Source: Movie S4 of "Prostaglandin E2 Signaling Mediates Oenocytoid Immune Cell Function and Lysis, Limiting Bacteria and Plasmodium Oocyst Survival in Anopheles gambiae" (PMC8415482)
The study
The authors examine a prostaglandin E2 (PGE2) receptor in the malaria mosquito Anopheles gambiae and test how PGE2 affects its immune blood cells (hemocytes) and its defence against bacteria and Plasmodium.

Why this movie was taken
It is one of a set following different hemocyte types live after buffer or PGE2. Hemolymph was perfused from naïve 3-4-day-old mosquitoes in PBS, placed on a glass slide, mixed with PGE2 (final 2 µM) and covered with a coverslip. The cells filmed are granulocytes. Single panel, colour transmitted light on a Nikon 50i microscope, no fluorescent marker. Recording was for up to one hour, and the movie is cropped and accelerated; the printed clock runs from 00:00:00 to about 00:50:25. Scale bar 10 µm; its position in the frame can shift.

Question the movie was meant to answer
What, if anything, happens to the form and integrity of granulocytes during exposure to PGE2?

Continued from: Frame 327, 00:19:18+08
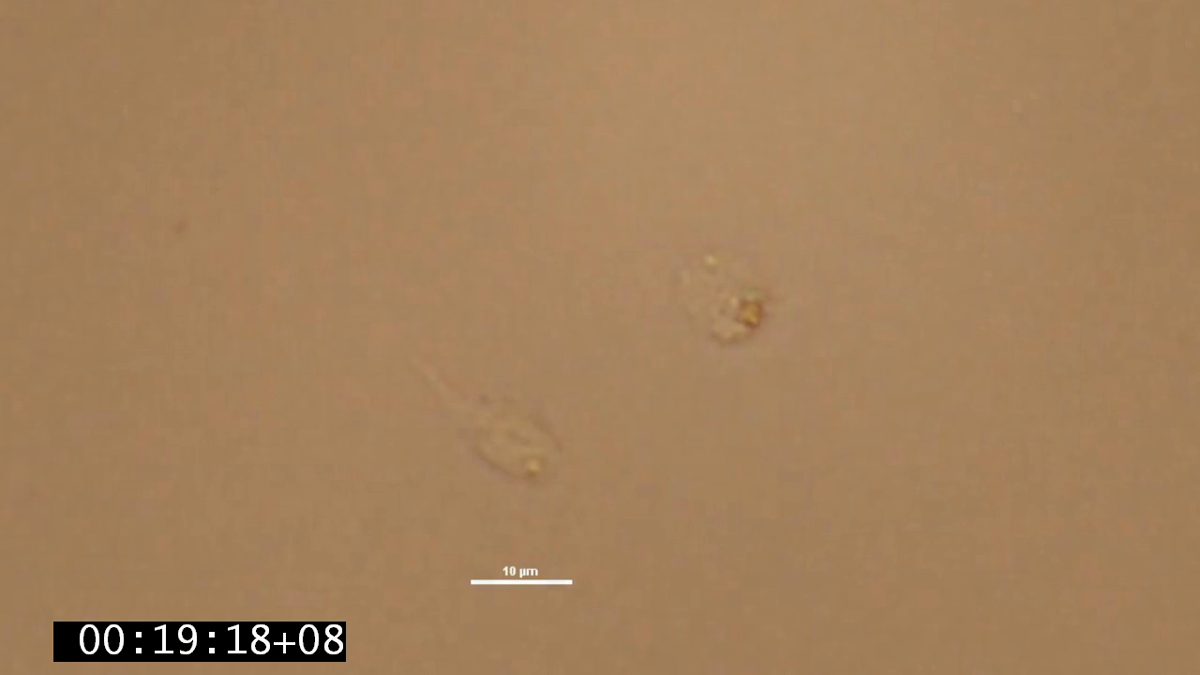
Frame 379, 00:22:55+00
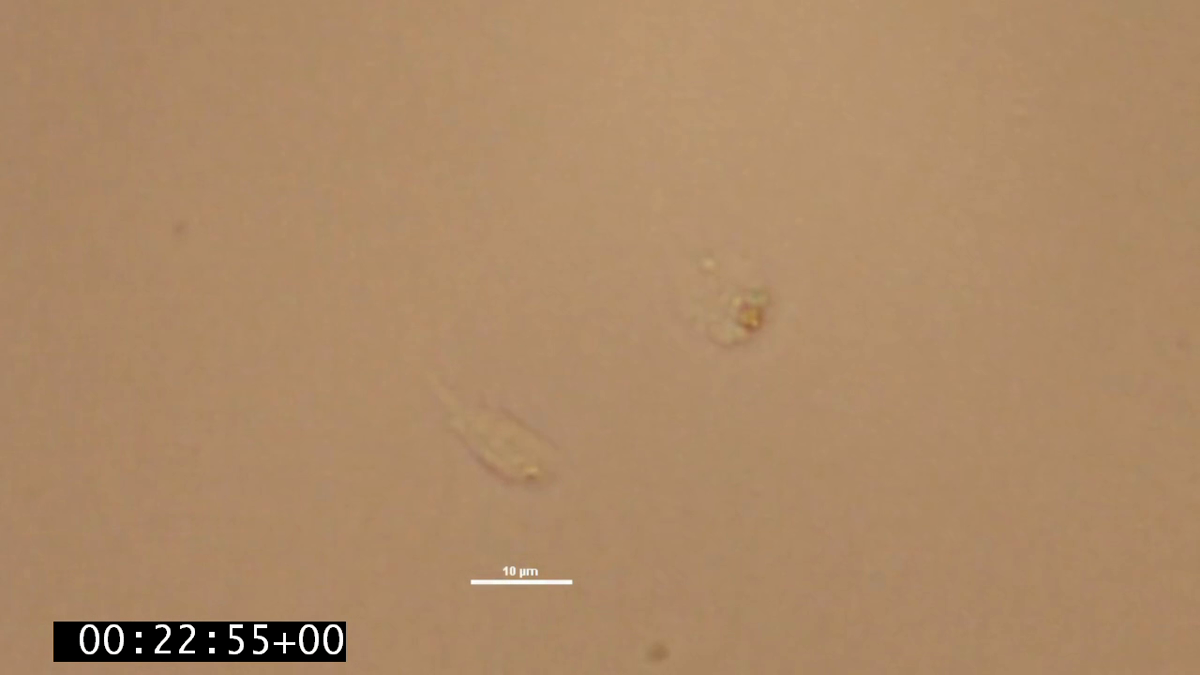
The spindle-shaped granulocyte keeps its process anchored while its body tapers more gradually into the base of the process. By 20:00 a broader shoulder appears where the shaft meets the body, and it persists through 22:55, making the cell look more elongated. Cytoplasm may be moving into the base, although focus alters how sharply the shoulder shows from one view to the next. The process reaches about its former length at 22:13. Its visible tip is then roughly 2 µm shorter at 22:55, but the field brightens and softens too, so retraction is unproven.

The broader granulocyte remains attached, and its thin rounded margin on the side away from the pigmented cluster is visible again around 20:00-20:33. Its later fading is therefore not evidence of rupture. The cluster and separate far-side granule stay in place. Nearly 23 minutes in, neither cell shows lysis or clear release of contents, so PGE2 has caused no visible loss of integrity.

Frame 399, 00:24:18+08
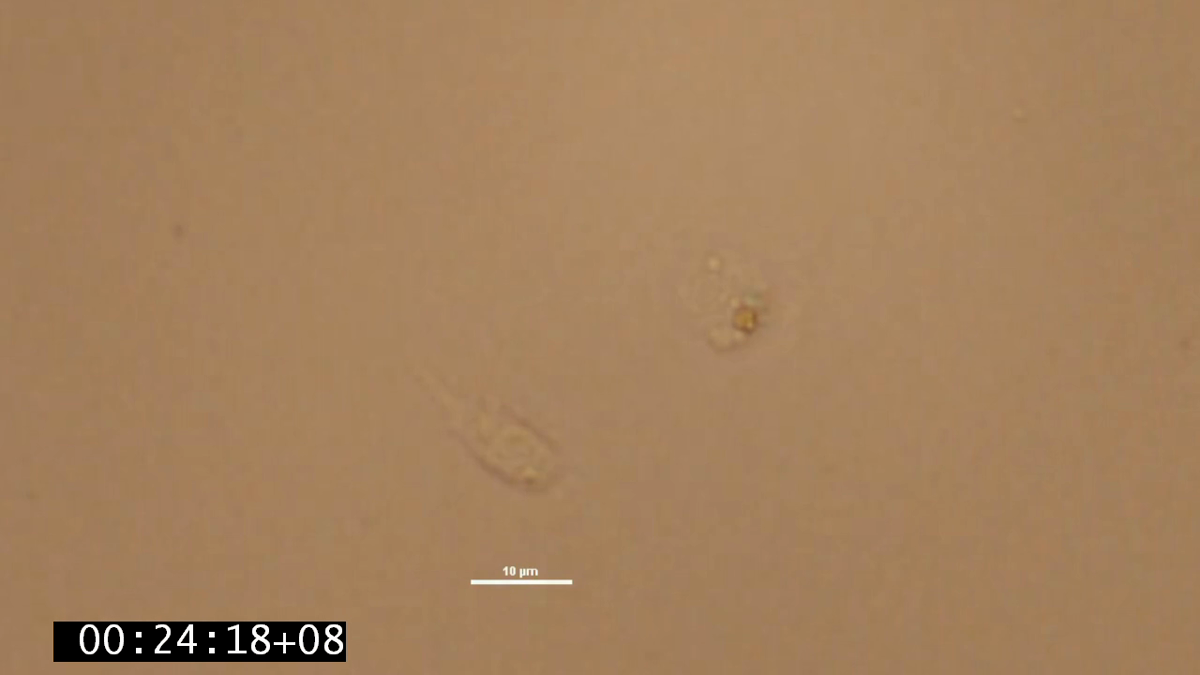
The broader granulocyte begins to turn its contents while both cells hold their attachments. Its separate far-side granule moves about half a micron and its pigmented cluster slightly the opposite way, relative to the glass, so the line between them turns by about 8 degrees in these 83 seconds. The spindle-shaped cell's granule stays put, which argues against drift of the whole field. Cytoplasmic flow or a small rotation of the thick part of the cell could do this. A pale lobe stays beside the cluster throughout. A faint margin now seems to surround the cluster too, perhaps thin lamella, so the cluster may not sit at the cell's true edge.

In the spindle-shaped granulocyte, a rounded internal structure about 4 µm across emerges around 23:20 and is clearest at 24:18. Its size and place in the thick part of the body suggest the nucleus, but a large vacuole or a small focus shift could give the same view. The process again reaches about 1 µm beyond its visible tip at 22:55, so the shortening I noted there was probably at least partly optical. After 24 minutes, neither cell visibly lyses or releases its contents under PGE2.

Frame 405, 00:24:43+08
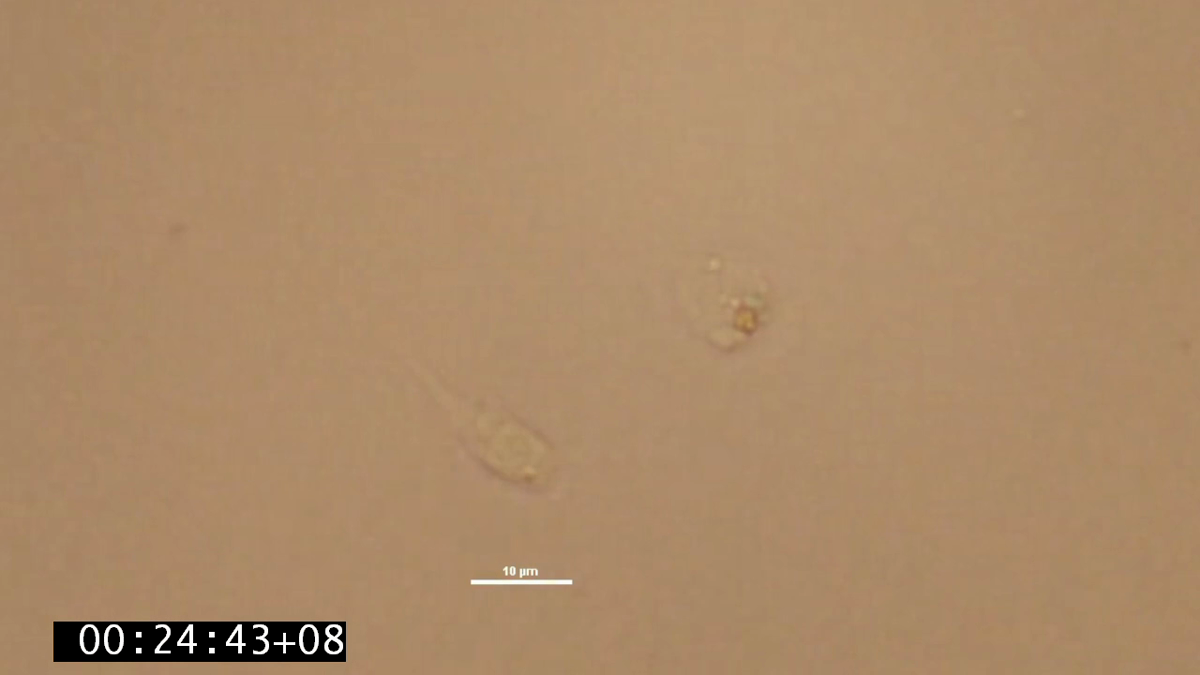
Neither granulocyte clearly changes form over these 25 seconds. The spindle-shaped cell keeps its body and blunt pole in place. Its process stays on the same line, now traceable about 1-2 µm farther out and joining the body more smoothly. Slight extension is possible, but the field brightens and the cells' edges change contrast together, so a thin tip coming into better focus is the simpler reading. The rounded structure in the thick part of the body persists at the same size and place through this change. That makes it a real organelle, most likely the nucleus, though a large vacuole is not excluded.

In the broader granulocyte, small refractile granules become distinct next to the pigmented cluster, and a thin margin shows beyond them. They probably came into focus, since granules were already seen there, and they lie within the cell outline, so they do not indicate secretion. Both cells remain whole, with no visible lysis under PGE2.

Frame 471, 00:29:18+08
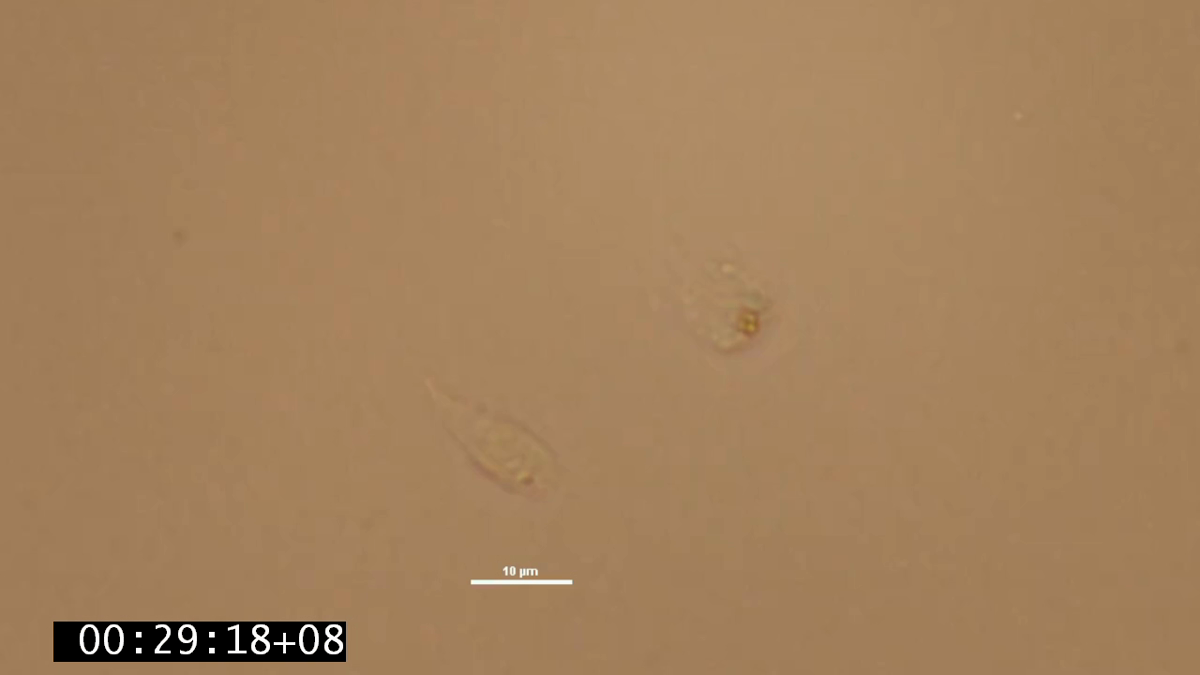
The broader granulocyte goes on turning its contents. Its far-side granule moves about 1.2 µm over the glass, the pigmented cluster about half a micron, and the line between them turns by a further 6 degrees or so while the two draw slightly closer. The spindle-shaped cell shows no matching turn, so the process lies within the broader cell, probably as cytoplasmic flow or slow rotation of its thick part. The far side shows more grains from about 28:36, and by 29:18 that margin looks faintly angular. This could be early ruffling or short protrusions driven by actin, but focus could also produce it.

The spindle-shaped granulocyte stays anchored. The base of its process is now about 3 µm wide some 2 µm out from the body, against under 2 µm in the first ten minutes, so cytoplasm has probably entered the base, and by 29:18 body and process merge into a smooth taper. The visible tip ends about 1-2 µm nearer the body, which focus may explain. The rounded structure I took for the nucleus is less distinct among small granules. Neither cell visibly lyses or releases its contents after 29 minutes, and spreading on glass would explain these slow changes as well as PGE2.

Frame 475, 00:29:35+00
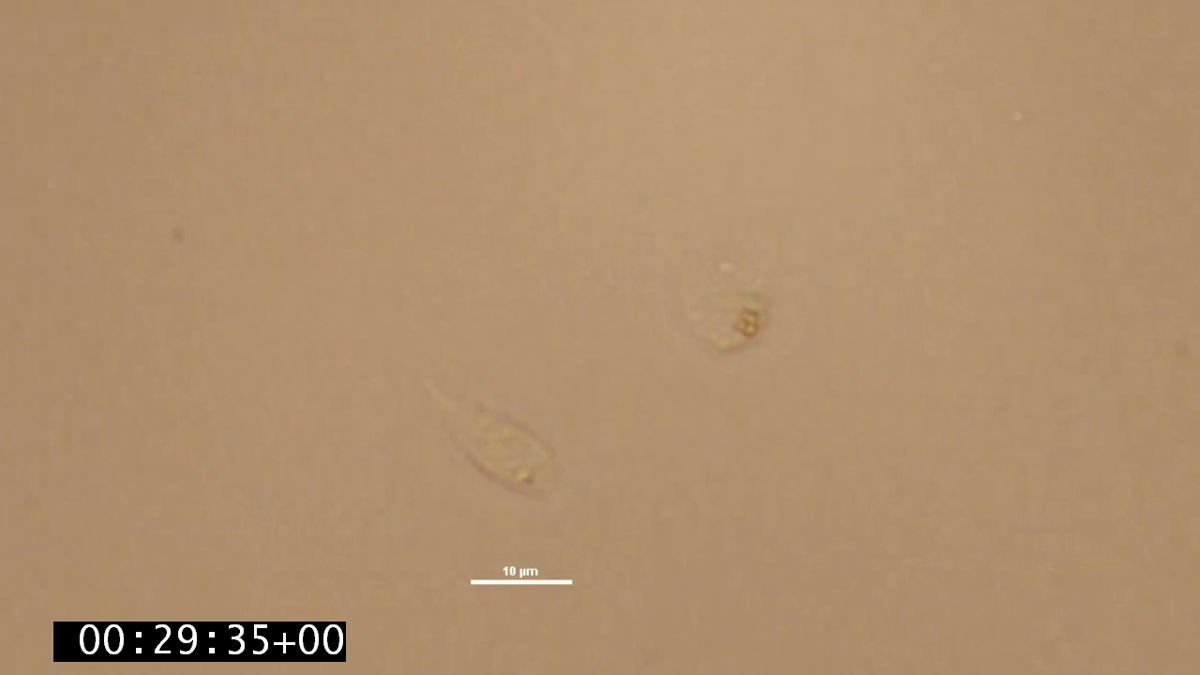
Neither granulocyte visibly changes its form or integrity over these 17 seconds. The spindle-shaped cell keeps its process anchored, with its tip within about half a micron of where it was, so adhesion there probably persists. The shaft looks paler and narrower where it joins the body by 29:35, but this comes as the whole field brightens. The smooth taper I attributed to cytoplasm entering the base was therefore probably at least partly optical. The refractile granule at the blunt pole stays inside the cell.

In the broader granulocyte, the margin away from the pigmented cluster looks smooth and rounded again and its grains fade, which weakens my suggestion of early ruffling there. Rapid actin-driven withdrawal is possible, but the simultaneous change in contrast is the simpler explanation. The cluster and far-side granule stay in place, and neither cell shows lysis or release of contents under PGE2.

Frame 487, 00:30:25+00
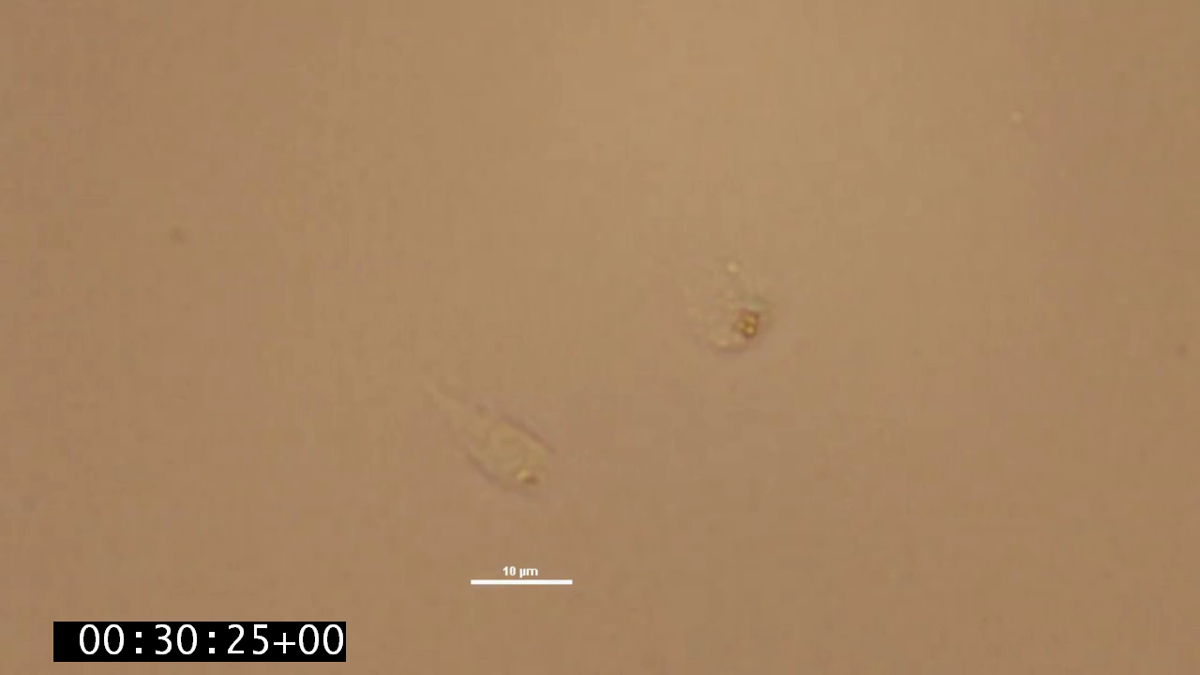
Neither granulocyte clearly changes form or integrity over these 50 seconds. The spindle-shaped cell keeps its process on the same line and still reaching about as far, so its adhesion probably persists. The process meets the body at a broader shoulder by 30:25, and the outline of the blunt pole fades. These changes build up as the field darkens and both cells lose edge contrast together, so a slow focus drift explains them better than cytoplasm flow or withdrawal. A curved internal boundary is again visible in the thick part of the body, supporting a lasting organelle there, probably the nucleus.

In the broader granulocyte, the smooth margin away from the pigmented cluster becomes faint and grainy from about 30:00. The cluster holds its position, while the separate refractile granule moves roughly half a micron in the same direction as before, so the slow turning of the contents continues. No granules appear outside the cell, so the fading margin is not evidence of rupture or secretion. Past 30 minutes, PGE2 has produced no visible lysis.

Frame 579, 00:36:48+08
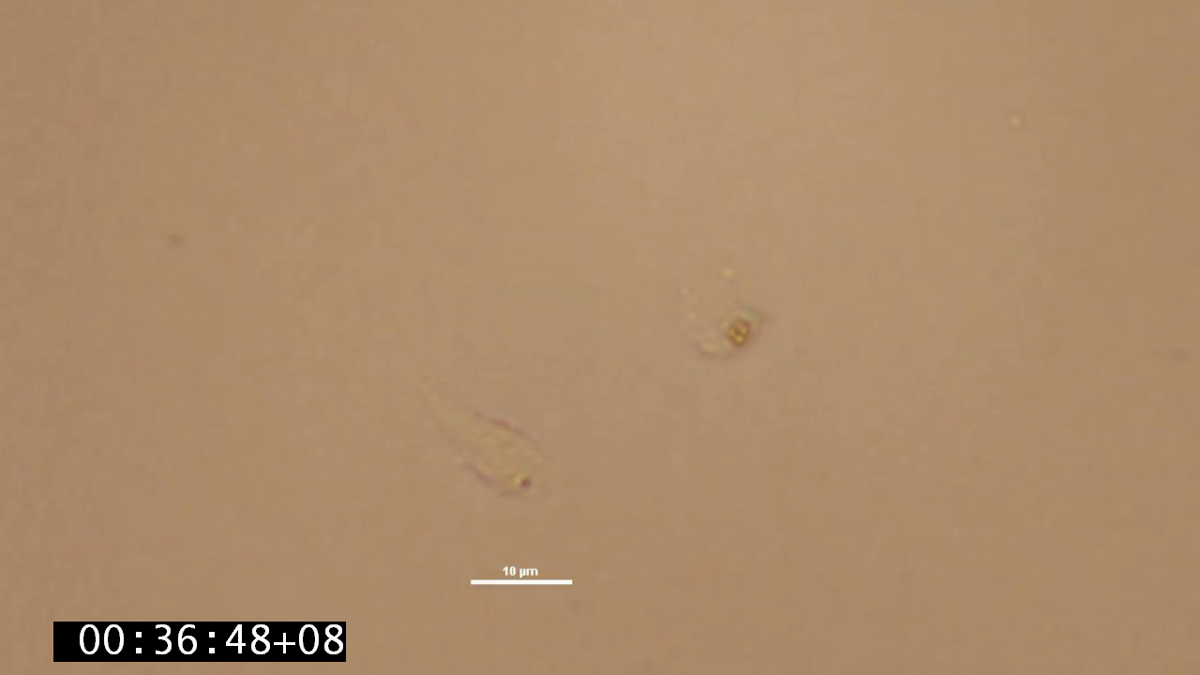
The broader granulocyte is slowly turning its contents while staying attached. Its pigmented cluster moves about 1 µm over the glass, mostly after about 32 minutes, while the far-side granule now stays put, so the line between them turns by roughly 7 degrees more. A second refractile inclusion beside the cluster also swings around it, by about 10 degrees, and the spindle-shaped cell stays fixed. Several structures turning the same way suggest cytoplasmic flow or rotation of the thick part of the cell rather than transport of the cluster alone. The cluster keeps its size, about 2 µm across. Pale cytoplasm or lamella remains beyond it, supporting the earlier suggestion that it does not sit at the true cell edge.

The spindle-shaped granulocyte keeps its process anchored on the same line, with no convincing change in length. Its shoulder is again a smooth taper and its blunt-pole granule turns darker, but granule brightness varies with focus and does not show secretion. Neither cell visibly lyses or sheds granules by nearly 37 minutes, so PGE2 still causes no evident loss of integrity.

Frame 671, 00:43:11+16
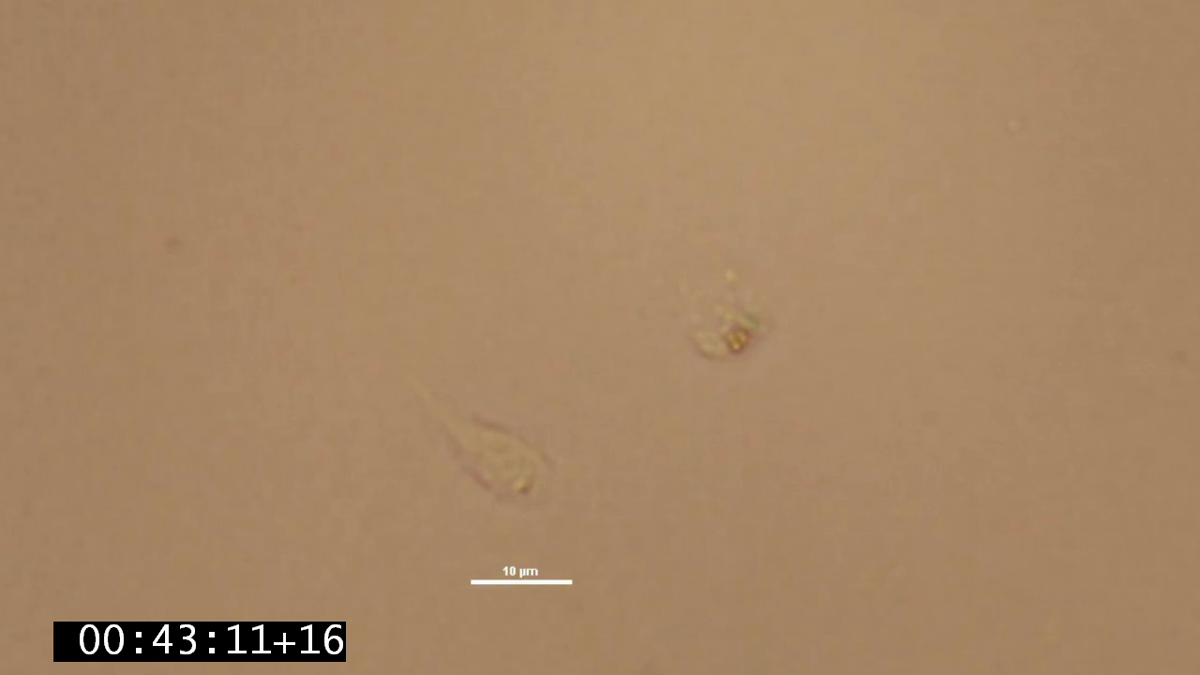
The broader granulocyte keeps its contents inside, and their turning slows. The line from the far-side granule to the pigmented cluster turns only about 4 degrees in these six minutes, and the spacing between them widens by about 0.3 µm. Small refractile granules beside the cluster become distinct between it and the far-side granule from about 38:53. Similar granules were visible there between 20 and 27 minutes, so these have probably come back into view and need not be new. The rounded lobe beside the cluster also stands out; it could be a vacuole or thicker cytoplasm.

The spindle-shaped granulocyte stays anchored by its process, which reaches about as far. The shaft looks narrower and the body more rounded from about 40:00, perhaps from cytoplasm moving back, but similar changes have reversed with focus. Its blunt-pole granule turns bright again, so the darkening was optical. Past 43 minutes, neither cell shows visible lysis or shedding under PGE2.

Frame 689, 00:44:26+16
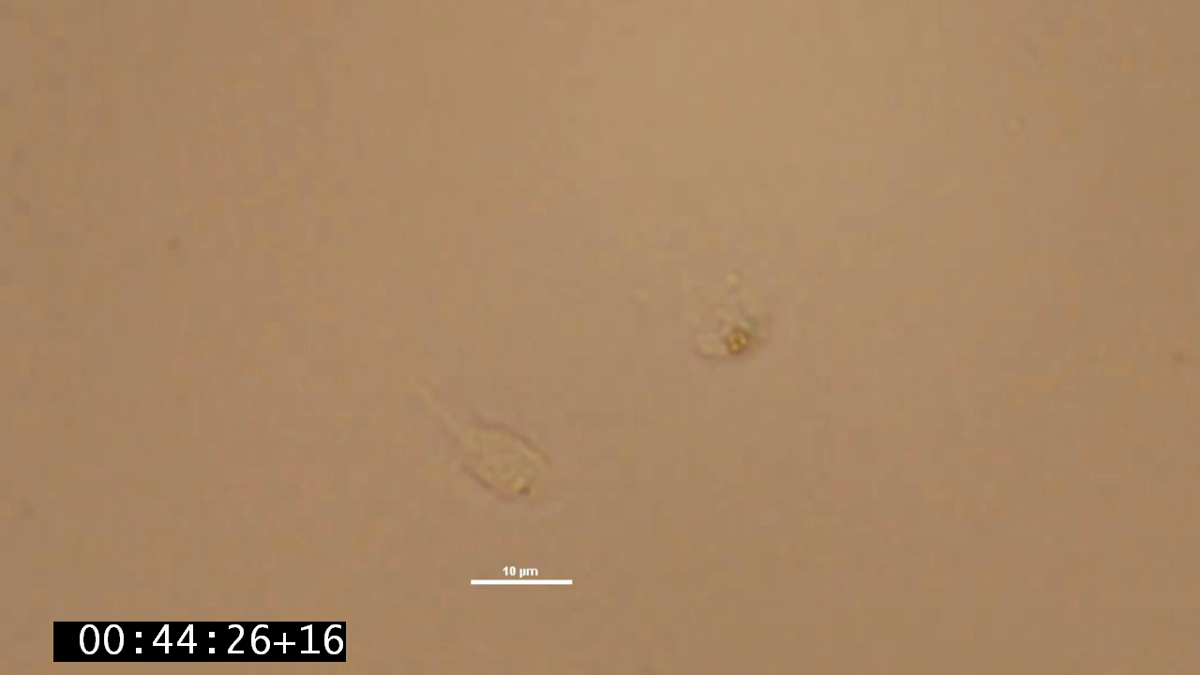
Neither granulocyte clearly changes form or integrity over these 75 seconds. The spindle-shaped cell keeps its process on the same line and reaching about as far, so its adhesion to the glass probably persists. By 44:26 the shaft stands out as a narrower strand and meets the body at a sharper shoulder. Cytoplasm draining back into the body could do this, but the change appears mainly in the last view, as contrast shifts across both cells, and earlier versions of it reversed. The blunt-pole granule stays inside.

The broader granulocyte briefly shows its smooth, thin margin away from the pigmented cluster around 43:36, so that lamella is still present even though it is hard to see by 44:26. The lobe beside the cluster looks flatter, probably through the same focus change. The cluster and far-side granule keep both their spacing and their alignment to within about a degree, so any turning of the contents is too slow to see here. Past 44 minutes, there is no visible lysis or clear granule release under PGE2.

